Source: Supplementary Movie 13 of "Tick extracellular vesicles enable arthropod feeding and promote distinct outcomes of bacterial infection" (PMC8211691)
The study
The authors collect extracellular vesicles, small membrane-bound particles released by cells, from tick cell lines and tick salivary glands. They measure the vesicles and test what they do in tick feeding and in infection of mice.

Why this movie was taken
It is a nanoparticle tracking analysis recording of vesicles purified from uninfected ISE6 cells, an embryo-derived line of the tick Ixodes scapularis. It is listed just before a recording from ISE6 cells infected with the parasite Babesia microti, and appears to be its uninfected control. Vesicles were purified from vesicle-depleted culture medium by stepwise centrifugation, 0.22 µm filtration and ultracentrifugation, then resuspended in PBS. No cells are in view. The method (NanoSight instrument) views particles in liquid by the light they scatter and follows their motion to estimate size and concentration; no fluorescent label is mentioned for this recording. Single greyscale panel; no clock or scale bar is visible, and frame interval and pixel size are not given.

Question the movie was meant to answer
How many particles, and of what sizes, are in the preparation from uninfected cells, for comparison with infected cells?

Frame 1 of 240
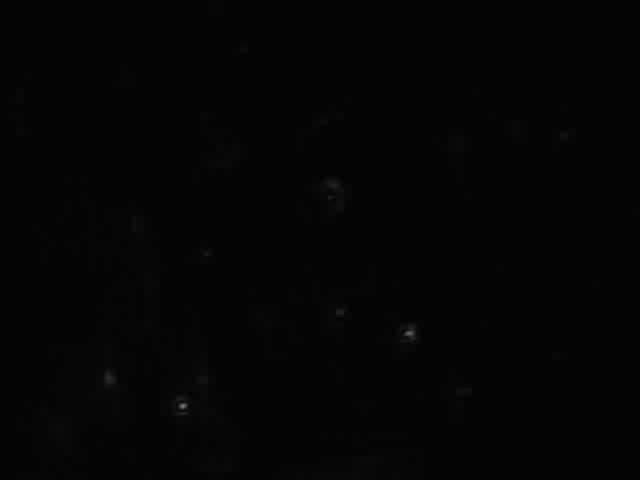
ISE6 tick cells release membrane-bound vesicles into their medium, and this recording samples those vesicles after purification, with no cells present. In animal cells generally, small vesicles arise when multivesicular endosomes fuse with the plasma membrane and release their contents (exosomes), or when the plasma membrane itself buds outward; both can carry proteins and RNA to other cells. In tick saliva, such cargo could reach the host's skin. Once in PBS, the vesicles no longer depend on cell activity: water molecules buffet them, and smaller ones diffuse faster, so their tracks will give hydrodynamic size and their number a concentration, the baseline for comparison with Babesia-infected cells.

At the start the suspension is sparse, with two strongly scattering particles, a handful of weaker ones, and others reduced to faint haze or rings because they lie outside the focal plane. Scattering rises roughly with the sixth power of diameter for particles this small, so the spread in brightness probably reflects a mixture of sizes, though depth and illumination contribute too. The brightest may be large vesicles or small clusters; the many smallest vesicles may go undetected. Without a label, protein aggregates could pass for vesicles, and a single frame cannot yet show diffusion.

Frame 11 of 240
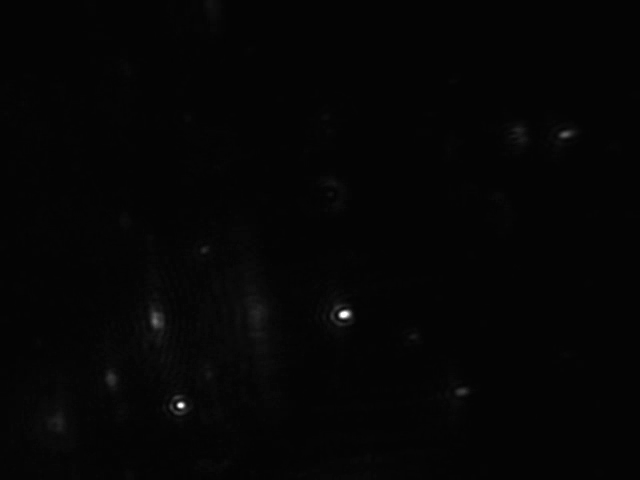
The vesicles are being jostled by water molecules, and these frames give the first sign of it. The well-focused particles shift only slightly from where they started, some in opposite directions, so there is no strong common flow and the steps look like Brownian motion. The displacements are small, which could mean large particles, movement hindered near a surface, or simply closely spaced frames. Because the vesicles passed a 0.22 µm filter, any much larger objects probably clumped afterwards, perhaps during pelleting.

Scattering fluctuates far more than position. The particle that started out brightest flares, nearly vanishes and returns, while a dim neighbour becomes the brightest and the other initially strong scatterer fades. Irregular clusters tumbling, movement in depth, or uneven, interfering laser light could all do this. The earlier reading of brightness as probable size is therefore too strong; diffusion is the safer measure. Faint objects that brighten in place are not newly added vesicles, so counts need many frames.

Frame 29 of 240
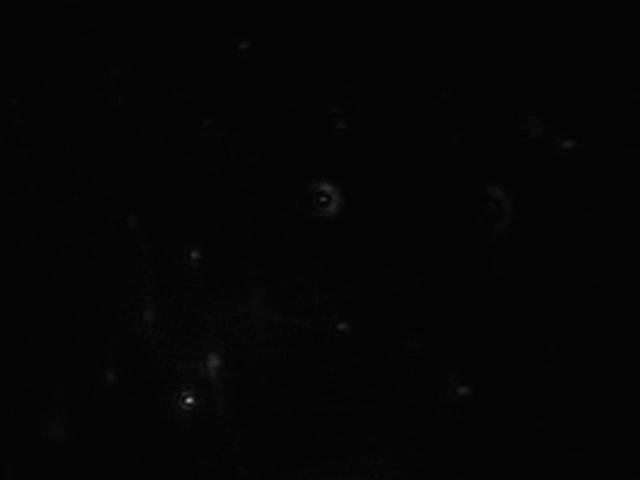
The vesicles are now clearly diffusing. Each well-tracked particle has wandered about its own image width, and the directions are unrelated: of the two brightest at frame 11, the lowest left one moved mainly right and a little up while the central right one moved down, and others went left or barely moved. These steps nearly cancel, so any bulk flow is small and thermal collisions account for the motion. Displacements have grown compared with the first ten frames, as a random walk predicts, which weakens the idea of particles stuck to a surface. One or two that hardly moved need not be larger, since single random steps vary; size comes from the mean squared displacement along each track.

Scattering still rises and falls independently in different particles, yet focused ones keep their shape and the ring stays a ring as they brighten or dim. Movement in depth is therefore a poorer explanation for the flicker than tumbling of irregular particles or uneven laser light. No particles visibly fuse or clump.

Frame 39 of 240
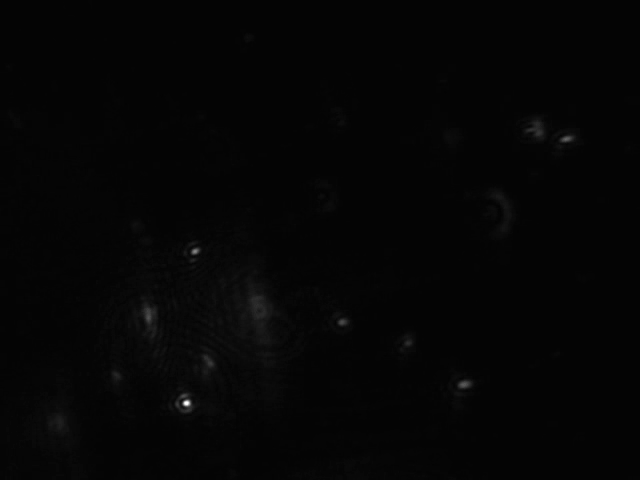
The vesicles keep diffusing, but a slight shared drift may now be added to their random walk. Most of the well-focused particles, along with the ringed one, ended a little higher, while the brightest one near the bottom moved down and left and others went sideways. A weak flow, perhaps convection, could add to the steps, though the sample is small. Drift must be subtracted before sizing, or vesicles would seem to diffuse faster and so look too small.

Three neighbouring particles flared together and dimmed together, while the ringed particle was faint. Separate particles should not keep tumbling in step, but this match lasted only a frame or so, and over the recording so far the same three brighten and dim with almost no shared rhythm. Coincidence is the simplest reading, so both tumbling of irregular clusters and shifting laser interference remain possible. One of the three was barely detectable before and after its flare, yet is visible again now, so single-frame counts miss particles already present. The closest pair remains separate, with no visible clumping.

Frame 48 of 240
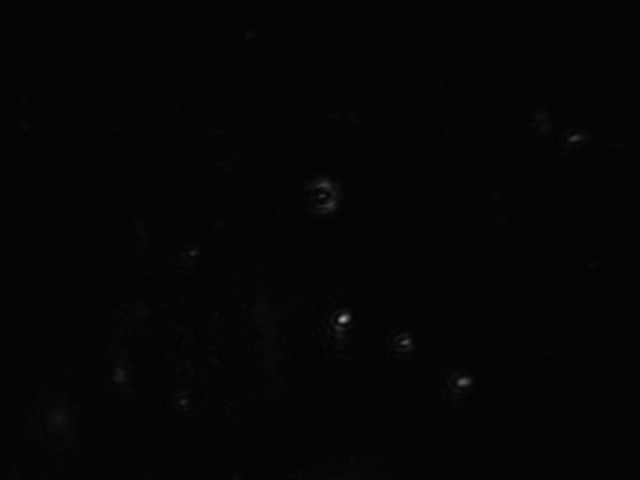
The vesicles go on diffusing as separate particles. The lower particles moved only slightly, while the upper right pair moved farther, both toward the edge of the field. The brighter member of that pair travelled farthest, stepping back once on the way, as a random walk can. It may be smaller and so more mobile, but a local current could have carried both. Most other trackable particles ended slightly higher, which weakly supports the drift suspected earlier, although some shifts are near the limit of what can be located.

Scattering changes again lack coordination: in the lower left group, one particle brightened while its neighbour dimmed, before nearly all were faint. Fine-grained interference could explain this, and so could tumbling of irregular particles. A central, ringed particle became conspicuous almost without moving, so it was revealed rather than added. Fewer visible particles on the left therefore need not mean vesicle loss, and nothing visibly clumped.

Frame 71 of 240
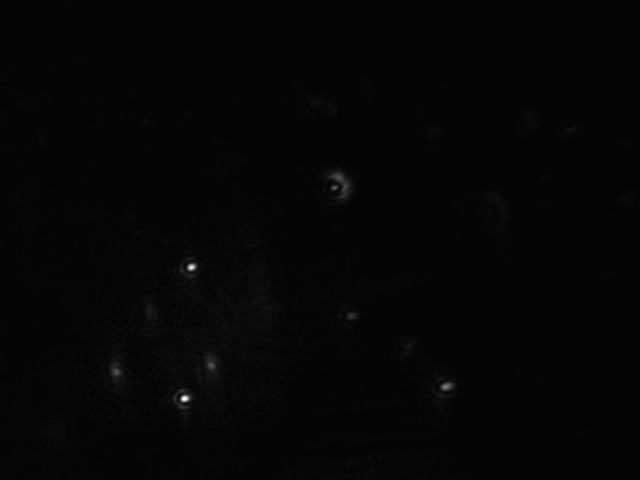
The vesicles keep diffusing, and the shared upward drift suspected earlier now looks weaker. The ringed particle moved up and right, while the upper particle of the left group moved down by a similar distance and the lower right particle moved left and slightly down, the longest shift in the field; the lowest of the left group barely moved. The upper right pair also stopped heading outward, with both members ending closer to the centre, so a steady local current is an unlikely cause of their earlier steps. Thermal collisions explain most of this motion, though a small drift could remain hidden in so few tracks.

Two well-separated left particles brightened, dimmed and brightened again partly in step, while the right-hand pair flared at different times. The match is loose and was weaker still in the earlier frames, so it may be chance; it does not decide between regional changes in laser light and particles tumbling independently. The left group's recovery confirms that its vesicles had not been lost. A hazy particle also became visible there, probably from dimness or depth, and nothing visibly merged.

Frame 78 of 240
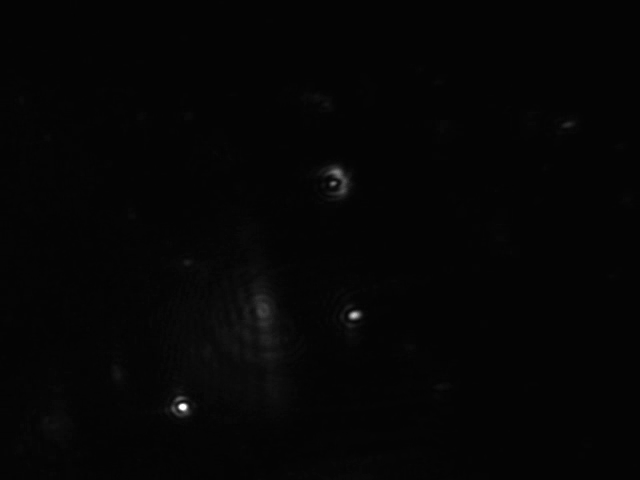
The vesicles continue to diffuse as separate particles, and their small steps still fit thermal motion without showing a clear shared flow. The ringed, upper left and upper right particles ended slightly higher, but the lowest left one moved farther in the opposite direction, and the two main lower right particles barely shifted. The lowest left particle's longer step does not by itself make it smaller.

The two left particles that seemed to flicker partly in step did not stay synchronized: the upper was bright while the lower nearly vanished, then they reversed. Their earlier match was therefore probably chance; fine-grained interference and tumbling of irregular particles both remain possible.

Near the centre, a diffuse, fringed patch strengthened where faint haze already lay. It is probably a scatterer well out of focus, not a newly formed cluster, since no vesicles were seen converging there. Several other particles dimmed near their previous positions, so the sparser view does not show vesicle loss.

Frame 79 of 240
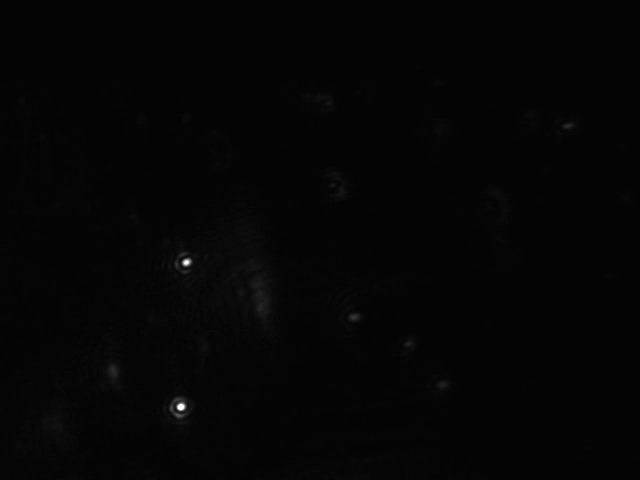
The vesicles hardly diffuse in a single frame, yet their scattering can change manyfold, so the flicker is much faster than their travel. The upper left particle went from barely visible to one of the brightest almost without moving, while the ringed and central right particles faded in place and the lowest left one stayed bright. Diffusion in depth should be about as slow as the sideways steps seen here, which makes it an unlikely cause.

Tumbling has a size limit. A sphere 200 nm across in water reorients in about a millisecond, probably too fast to show between video frames, whereas clusters several hundred nanometres across could turn at about that rate. Tumbling would therefore suit clusters better than single small vesicles, and shifting interference remains possible for either.

The central haze changed shape while focused particles stayed put, which fits interference from out-of-focus scatter better than a travelling cluster. Two faint lower right particles brightened near their earlier positions, confirming they had not been lost.

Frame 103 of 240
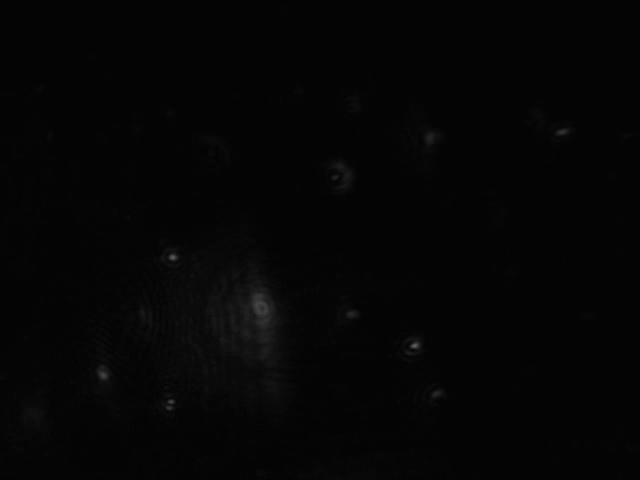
The vesicles on the left may now have a small shared drift on top of their diffusion. Three well-tracked ones and a hazy neighbour all ended to the left, by similar distances in the focused three, and the upper one moved that way fairly steadily. Elsewhere directions still differ: the ringed particle rose, the two lower right particles moved toward each other sideways while the lower one sank, leaving their distance unchanged, and two upper right particles, one sharp and one hazy, went down and left. A weak local current is possible, but a few random walks can agree by chance.

The central fringed patch faded and returned at nearly the same place, now strongest with a ringed core. This supports one persistent, out-of-focus scatterer rather than newly gathered vesicles. Its slight movement suggests a large or surface-bound object, though its blur makes position uncertain.

The lowest left particle now looks double-lobed. With no second particle seen approaching and its brightness having flickered throughout, interference or a turning cluster is likelier than a vesicle splitting.

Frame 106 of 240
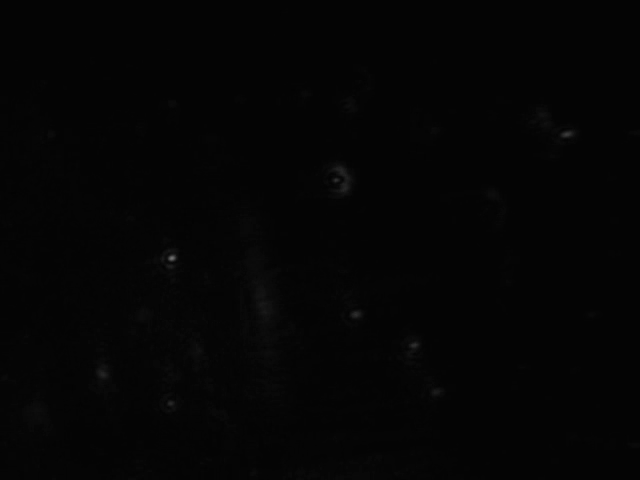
The vesicles scarcely diffuse over these three frames, so the leftward drift I suspected is not supported: the left-hand particles nearly hold their positions, while the central right and far upper right ones step slightly right and the ringed one slightly down. That fits small thermal steps, although so short an interval could hide a slow current.

The lowest left particle lost its double-lobed look within one frame and stayed a single spot, with no partner seen leaving. This argues against splitting, and favours interference or a turning cluster.

The central scatterer faded, recovered its ringed core at almost the same place, then nearly vanished. Diffusion would not carry a large object out and back that fast, so its light is probably fluctuating while it stays put, perhaps out of focus or on a surface. Its neighbours flickered on different schedules, so a uniform change in laser power cannot explain everything. The fainter field therefore does not mean fewer vesicles.

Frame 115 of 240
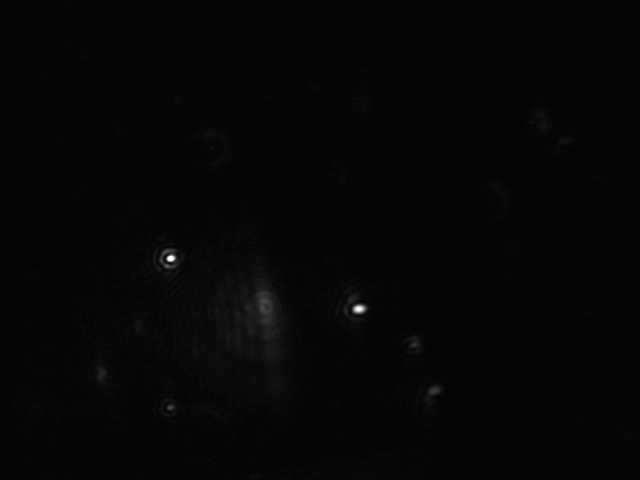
The vesicles keep diffusing separately in unrelated directions, as thermal collisions would produce. The central right particle ended up and to the right and the ringed one higher, the lowest left and far upper right ones ended lower, and the upper left one finished almost where it began. That last particle is not necessarily stuck, because a random walk can return to its start.

The central right particle brightened over several frames and stayed bright while its neighbours flickered. This slower change could come from a small shift in depth, a slowly turning cluster or its position in the laser pattern; it does not show growth or fusion, since no partner reached it.

The central scatterer repeatedly regained its ringed core in nearly the same place. It vanished just as the two left particles flared, then returned as the lower one dimmed, so overall laser power cannot be the sole cause. A faint ring above the left group also became visible, probably from an out-of-focus particle.

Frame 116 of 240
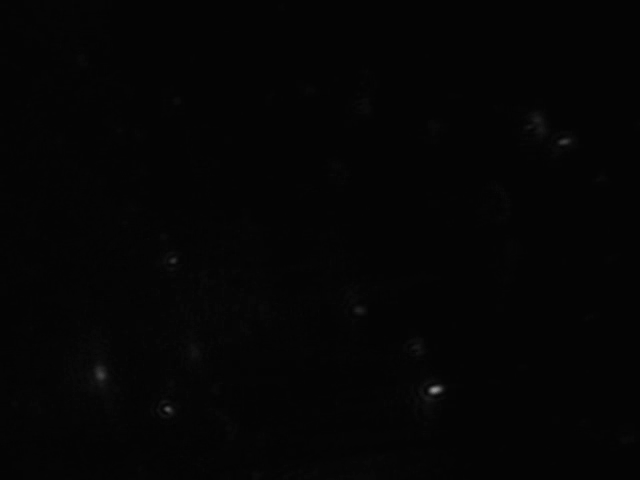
The vesicles barely diffuse in this single frame, so the large change is in how much light they scatter. The upper left and central right particles lose most of their brightness while shifting far less than their own image width, and the closest pairs stay separate. The central right particle had stayed bright for several frames, so its sudden drop makes the slow change in depth I offered at frame 115 less likely.

The changes have a loose spatial order: the central scatterer and the faint ring above the left group also nearly vanish, while the lower right, far upper right and far left particles brighten. That would fit laser light being redistributed across the field, though one frame could be coincidence and turning clusters remain possible. A faint haze now seen between the left particles and the centre was probably hidden by the central scatterer's glow, so it does not show a new vesicle. Nothing here indicates vesicle loss or rupture.

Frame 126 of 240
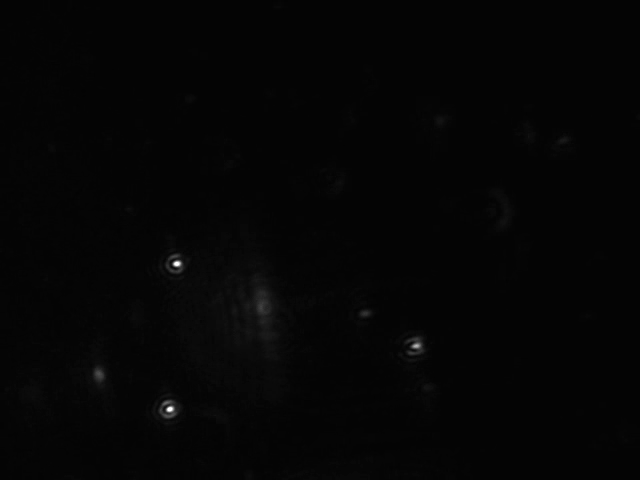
The vesicles keep diffusing in small, unrelated steps: the upper left and central right particles end slightly right and down, the dimmed lower right one ends to the left, and the lowest left one hardly moves. This still looks like thermal motion without clear shared flow.

On the left, a hazy particle brightened above the far left one as that one dimmed, which could pass for a single vesicle jumping. Both were visible together before the haze faded and the far left particle recovered in place, so these are two scatterers, and a tracker that linked them would record a false long step and underestimate size.

The central scatterer and upper left particle vanished together while the lowest left one flared; now all three are bright, as is one lower right particle, while its neighbour has faded. The spatial order I suggested at frame 116 therefore does not hold. Fine-grained interference or turning clusters remain possible, and nothing visibly fused or was lost.

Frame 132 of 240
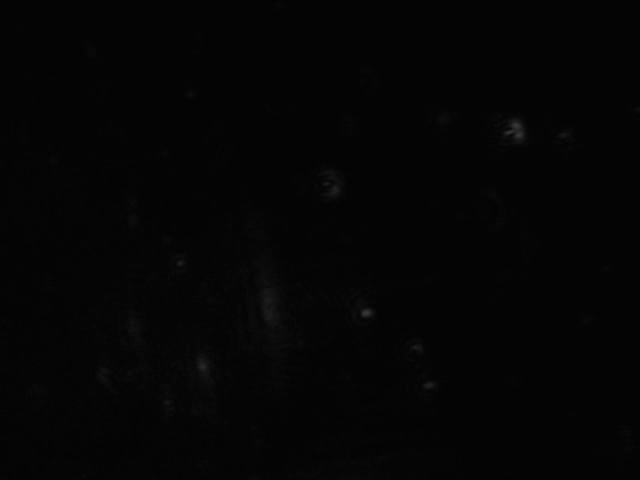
The vesicles keep diffusing by small, uncoordinated steps while their scattering changes far faster. The lowest left and far upper right particles end slightly higher and the upper left one slightly right, while the central right and lower right particles barely move, so no shared flow is evident.

The lowest left particle briefly looks double-lobed again, becomes one bright spot in the next frame, then nearly disappears. This recurrence without a partner arriving or leaving strengthens the case for one persistent scatterer, perhaps two or more joined vesicles, although interference in a single particle could look similar. Its near disappearance need not mean rupture, since it has recovered from such dimming before.

A hazy upper right particle brightens, but its uneven, fringed image makes its apparent leftward step unreliable for sizing. The haze between the left group and centre recurs near one place, supporting a persistent out-of-focus scatterer. The upper left particle remains detectable after its abrupt dimming, so it was not lost.

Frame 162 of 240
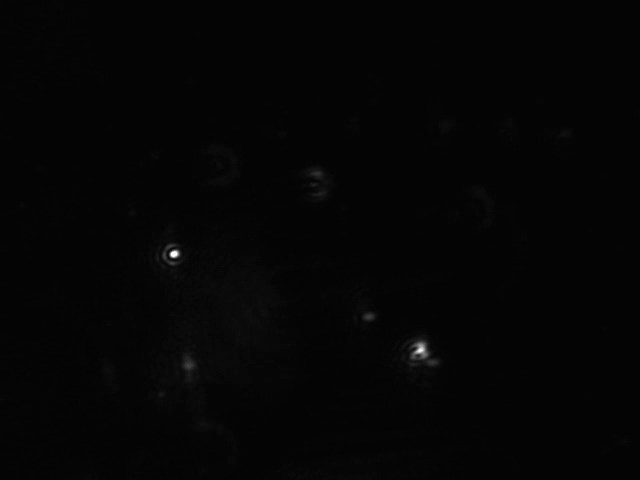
Two vesicles or small clusters at the lower right have come close together, the nearest approach so far, but the frames do not show them joining. The lower one climbs in several small steps while its upper neighbour stays almost in place, roughly halving their gap until their images nearly touch. Ordinary diffusion could produce this, but the climb is about two and a half times what this particle's usual steps predict for so many frames, so a very local current may have helped. The flat image cannot show whether they lie at the same depth. If their light overlaps, tracking software could merge them into one particle, lowering the count and distorting the size.

The upper member brightened and developed rings while the two were still clearly apart, so fusion did not cause the flare; a small depth change or a turning cluster could contribute. Elsewhere, the ringed particle and several left-hand ones ended left, but the central right and far left ones ended right, leaving a weak local drift possible but unproven. The upper left particle's renewed flare confirms that it had persisted through its dim phase.

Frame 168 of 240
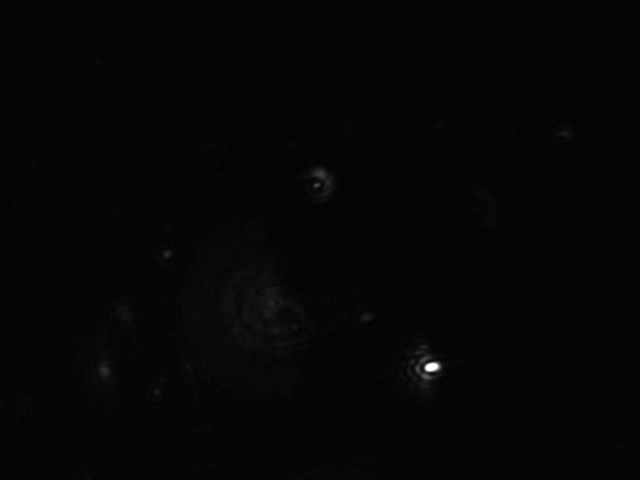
The two close particles at the lower right did not merge; the interval instead shows how easily a flicker could pass for fusion. The lower one brightened sharply in a single frame, then both were resolved side by side, and after that the upper one dimmed to a faint remnant among its neighbour's diffraction rings. The lower one ended slightly farther down, so the approach seen at frame 162 has stopped and, if anything, reversed a little, as expected for random walks without lasting attachment. A weak association cannot be excluded in so short a time. A tracker could still drop the upper member or assign both to one track.

Elsewhere the particles diffuse only slightly: the upper left one drifts left while blinking nearly every frame, and the ringed one nearly disappears and returns almost in place. The central scatterer also regains its ringed core, and the haze above the far left particle reappears where it was seen before. These recoveries show vesicles or clusters persisting through dim phases, not a changing population.

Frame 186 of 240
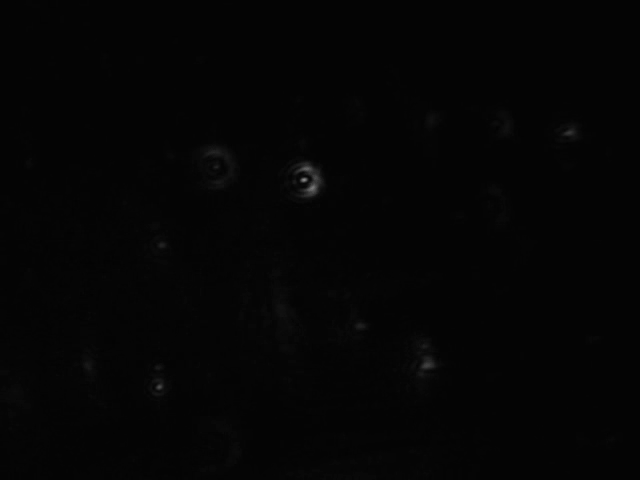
The vesicles keep diffusing, and most trackable ones ended left, but their tracks do not suit a single shared current. The far left particle moved left fairly steadily and the ringed one mainly in the second half, while the central right one made its leftward shift early and then only sank a little. Between the left group and the centre, a hazy particle travelled steadily right before fading, while the far left one, at nearly the same height, went the other way. A weak drift at some depths remains possible, but individual random walks explain this better.

The lower right pair stays close and separately resolved, with its gap little changed. Loose attachment or simply slow diffusion could keep them together; nothing shows fusion. The lower member swung between dim and very bright throughout.

The ring above the left group strengthened where it was already faintly detectable, so it is probably a persistent out-of-focus particle. A faint spot near the lowest left particle shifted from its upper right to directly above it. Diffracted light from the same particle should keep a fixed place, so this is probably a second, dimmer vesicle and not a sign of splitting.

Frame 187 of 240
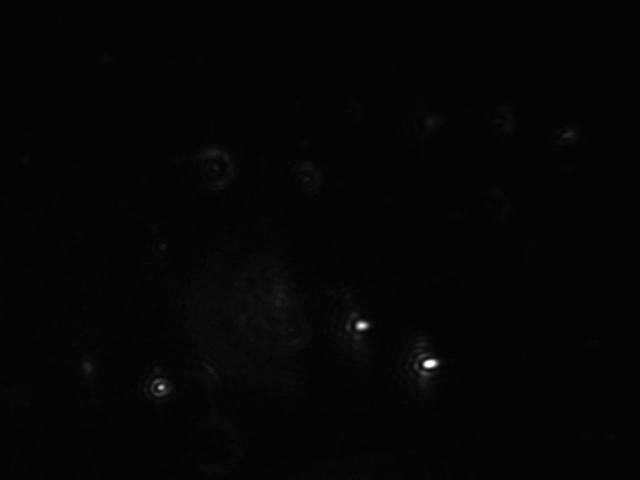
The vesicles barely diffuse in this single frame, but the light they scatter is redistributed again. The central right particle and the lower member of the lower right pair flare sharply almost in place, while the ringed particle near the upper centre loses most of its light without leaving. No vesicle can grow or shrink that fast, so fluctuating interference or turning clusters remain the likely causes. Two neighbours flaring together may be coincidence, since earlier synchrony did not last. The small rightward shifts in several particles partly reflect their changing image shapes, so they do not show flow.

In the lower right pair, the upper member is no longer clearly resolved among its bright neighbour's diffraction fringes. This is probably masking, as at frame 168, and not fusion. The dim spot above the lowest left particle also fades from view as that particle brightens, so its own light or its neighbour's glare could be responsible. The broad fringed patch spreading over the earlier haze in one frame is too sudden for vesicles gathering there, and fits out-of-focus scatter.

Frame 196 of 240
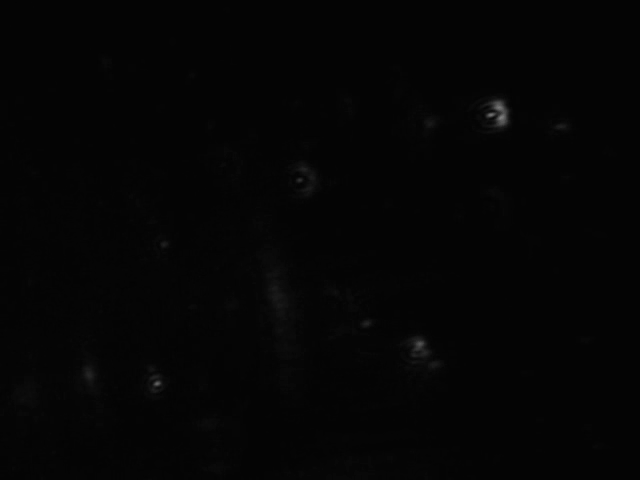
The two vesicles or clusters at the lower right remain separate: the upper member reappears beside its neighbour as soon as that neighbour's glare falls. This supports the masking suggested at frame 187. Their gap changes little, so slow diffusion or loose attachment could still keep them near each other, and by the end the upper one is the brighter, so brightness does not rank their sizes.

Elsewhere steps stay small and unrelated: the far upper right particle ends up and left, the far left one slightly down, and the central right one slightly right. On the left, the lowest particle and a hazy neighbour flare alternately, which could be tracked as one vesicle jumping. Both are visible together at times, so they are two scatterers. The faint spot by the lowest left particle returns, now toward its upper left, so it has wandered partly around its neighbour. That supports a separate, dimmer vesicle, of the kind that a bright neighbour can hide from a count.

The central haze regained its ringed core, then narrowed to a streak, consistent with persistent out-of-focus scatter. An upper right ringed particle flared nearly in place, so it is not a new arrival.

